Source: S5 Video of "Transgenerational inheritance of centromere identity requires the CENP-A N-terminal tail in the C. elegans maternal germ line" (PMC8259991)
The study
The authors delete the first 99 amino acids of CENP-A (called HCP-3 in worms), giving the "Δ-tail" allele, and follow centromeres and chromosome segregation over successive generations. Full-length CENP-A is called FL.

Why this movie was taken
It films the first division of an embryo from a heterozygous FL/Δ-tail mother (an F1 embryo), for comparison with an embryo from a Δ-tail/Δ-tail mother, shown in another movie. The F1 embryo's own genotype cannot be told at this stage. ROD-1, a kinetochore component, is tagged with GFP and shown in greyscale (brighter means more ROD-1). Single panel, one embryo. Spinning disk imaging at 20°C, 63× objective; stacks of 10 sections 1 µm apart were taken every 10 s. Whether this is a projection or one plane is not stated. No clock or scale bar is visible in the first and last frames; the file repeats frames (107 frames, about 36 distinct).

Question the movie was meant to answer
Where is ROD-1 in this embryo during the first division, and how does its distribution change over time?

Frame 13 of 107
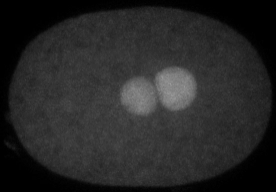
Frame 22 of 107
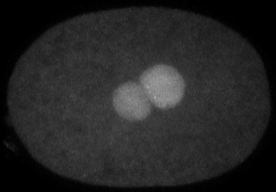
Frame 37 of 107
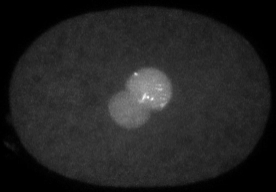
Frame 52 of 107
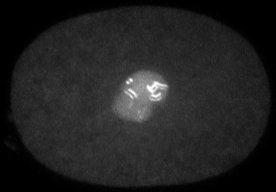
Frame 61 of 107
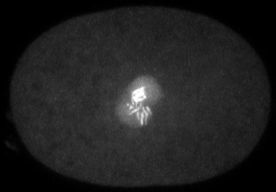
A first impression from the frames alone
The two parental chromosome sets load ROD-1 out of step, and the egg's set stays dimmer even after it loads. Seen: points appear in the sperm pronucleus around frames 22-25 and become bright paired bars by 43-46. The egg pronucleus stays smooth until about frame 52, then shows faint lines that become bars by 58-61. At roughly 10 s per distinct frame the delay is about 100 s, although both nuclei share one cytoplasm and both already hold soluble ROD-1. Established: worm oocytes largely lose CENP-A in meiosis and rebuild it after fertilization, while sperm chromatin brings in CENP-A. Inference: the egg set may need more time to rebuild CENP-A or condense, and a reduced full-length supply from an FL/Δ-tail mother could lengthen this. A delay from later condensation alone would also occur in wild type. The sperm pronucleus does not look slow, so any dosage effect may be specific to the maternal chromosomes. Focus may explain some of the dimness, but less easily the ordered appearance.

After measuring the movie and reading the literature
Sperm chromosomes gather ROD-1 before egg chromosomes
In the one worm embryo filmed, the chromosomes that appear to come from the sperm gather the kinetochore protein ROD-1 about a minute and a half before those from the egg, although sperm chromosomes arrive without the centromere protein CENP-A; the cause is untested.

The decisive tests could not be run: there is no ROD-1 movie of an FL/FL embryo, no raw z-stack and no parental marker. What follows rests on one embryo.

Seen. After fertilisation two nuclei, one from each parent, share the same cytoplasm. In the right-hand nucleus, inferred to be the sperm's, ROD-1 spots rise above background at frame 25 and become paired bars. The egg nucleus stays at its noise floor until frame 49 and steps up at 52. Since each image is shown three times, the gap is nine time points, about 90 s. Both outlines are equally sharp, so plain blur is unlikely, but egg chromosomes outside a single displayed plane remain possible. Lasting dimness is not confirmed: contrast is about half at frame 58 but equal relative to nucleoplasm at 61, still lower in absolute terms, and the display saturates.

The first reader's cause starts from the wrong premise. The source states that C. elegans inherits CENP-A only on maternal chromosomes. The set that must build centromeres anew therefore loads ROD-1 first. KNL-2 is on both sets before the nuclei meet in another F1 embryo, and H2B does not show late egg condensation. This makes a maternal CENP-A shortage less likely; without FL/FL timing it does not exclude one.

My preferred account, at 0.45, is that the two nuclei were out of step. Soluble ROD-1 climbs only in the sperm nucleus here, and in the single HCP-4 embryo the sperm nucleus loses its soluble pool 30-40 s earlier. But only that one of three other F1 movies shows a sperm lead. H2B points the other way, HCP-4 spots are noisy, the two leads differ in length, and S6 shows no clear sperm-first step. Centrosomes are a possible source, since pore breakdown begins near them, but they lie beside both nuclei in S3. The mechanism is untested.

Fig 5B prints the asymmetry in its F1 ROD-1 still; the passages read do not discuss it. The FL/FL still appears later in mitosis and settles nothing. The nearest paper I opened, PMC10355831, describes ordered envelope breakdown but, in the passages read, no parental comparison of kinetochores. Two older papers that may report sperm-first breakdown were unavailable.

What would decide it: ROD-1 z-stacks from several FL/FL and FL/Δ-tail embryos with histone and envelope permeability markers, then embryos whose centrosomes detach from the sperm nucleus.

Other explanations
1. Egg must rebuild CENP-A, slowed by low full-length dose (first reader): 0.07. The needed test, FL/FL timing of ROD-1, cannot be run. Against: the source says CENP-A is inherited on maternal, not paternal, chromosomes, so the sperm set builds centromeres anew; KNL-2 is on both sets early. For: the paper reports lower Δ-tail than FL CENP-A in oocytes and embryonic metaphases, so a maternal defect is not excluded.
2. Later egg condensation: 0.08. In S3, one embryo, egg H2B SD/99th percentile is higher than sperm: 2.7/23 vs 1.7/19 at frame 45, 4.0/30 vs 2.0/18 at 59. Focus and H2B content differ too, so this weakens the rival without excluding it.
3. Focal plane or display: 0.2. Against: equal edge sharpness, stable egg nucleoplasm, abrupt onset. For: projection state unknown; resting brightness order reverses in S6 (egg 61, sperm 42), which looks plane-dependent. Needs raw stacks.
4. Peculiarity of this embryo or its genotype: 0.15. With one embryo it cannot be excluded. The F1 HCP-4 still is also lopsided; FL/FL stills are not, but seem to be a later stage.
The remaining 0.05 is unassigned.

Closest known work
Nearest opened: PMC10355831 (passages only). Same: C. elegans zygote, parental pronuclei, envelope and pore breakdown ordered in space and time, starting near centrosomes. Different: the passages read do not compare sperm with egg nuclei for ROD-1 or kinetochores. Left as new, if it holds: a sperm-first ROD-1 lag of about 90 s, in one embryo.
PMC5818066 (opened, passages only): kinetochore dynein and ROD-1 in one-cell embryos; no parental comparison in those passages.
PMC8259991 (source, opened in passages): CENP-A inherited on maternal chromosomes only.
Not opened, abstracts only: PMC7544505 (PLK-1 and lamina in zygote), PMC6303103 (BUB-1 recruits RZZ), PMC4491702 (Drosophila paternal delay, mutant, opposite sign).
Unavailable: Portier 2007 and Hachet 2012, which may already report a sperm-first breakdown.

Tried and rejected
A two-disc sigmoid fit failed after two frames. In the first segmentation sperm bars leaked into the egg mask and gave false egg signal at frames 31-49; those values were discarded after comparison with the image sheet, which shows a smooth egg nucleus. Repeated frames are triplets and whole-embryo signal falls smoothly 55 to 34, so splicing or bleaching does not explain a gain in one nucleus. The same measure in S6, which has no kinetochores, gives 7-14% in both nuclei. Lasting dimness of the egg set was dropped. Literature searches found no sperm-first ROD-1 report, but were limited to open titles and abstracts.

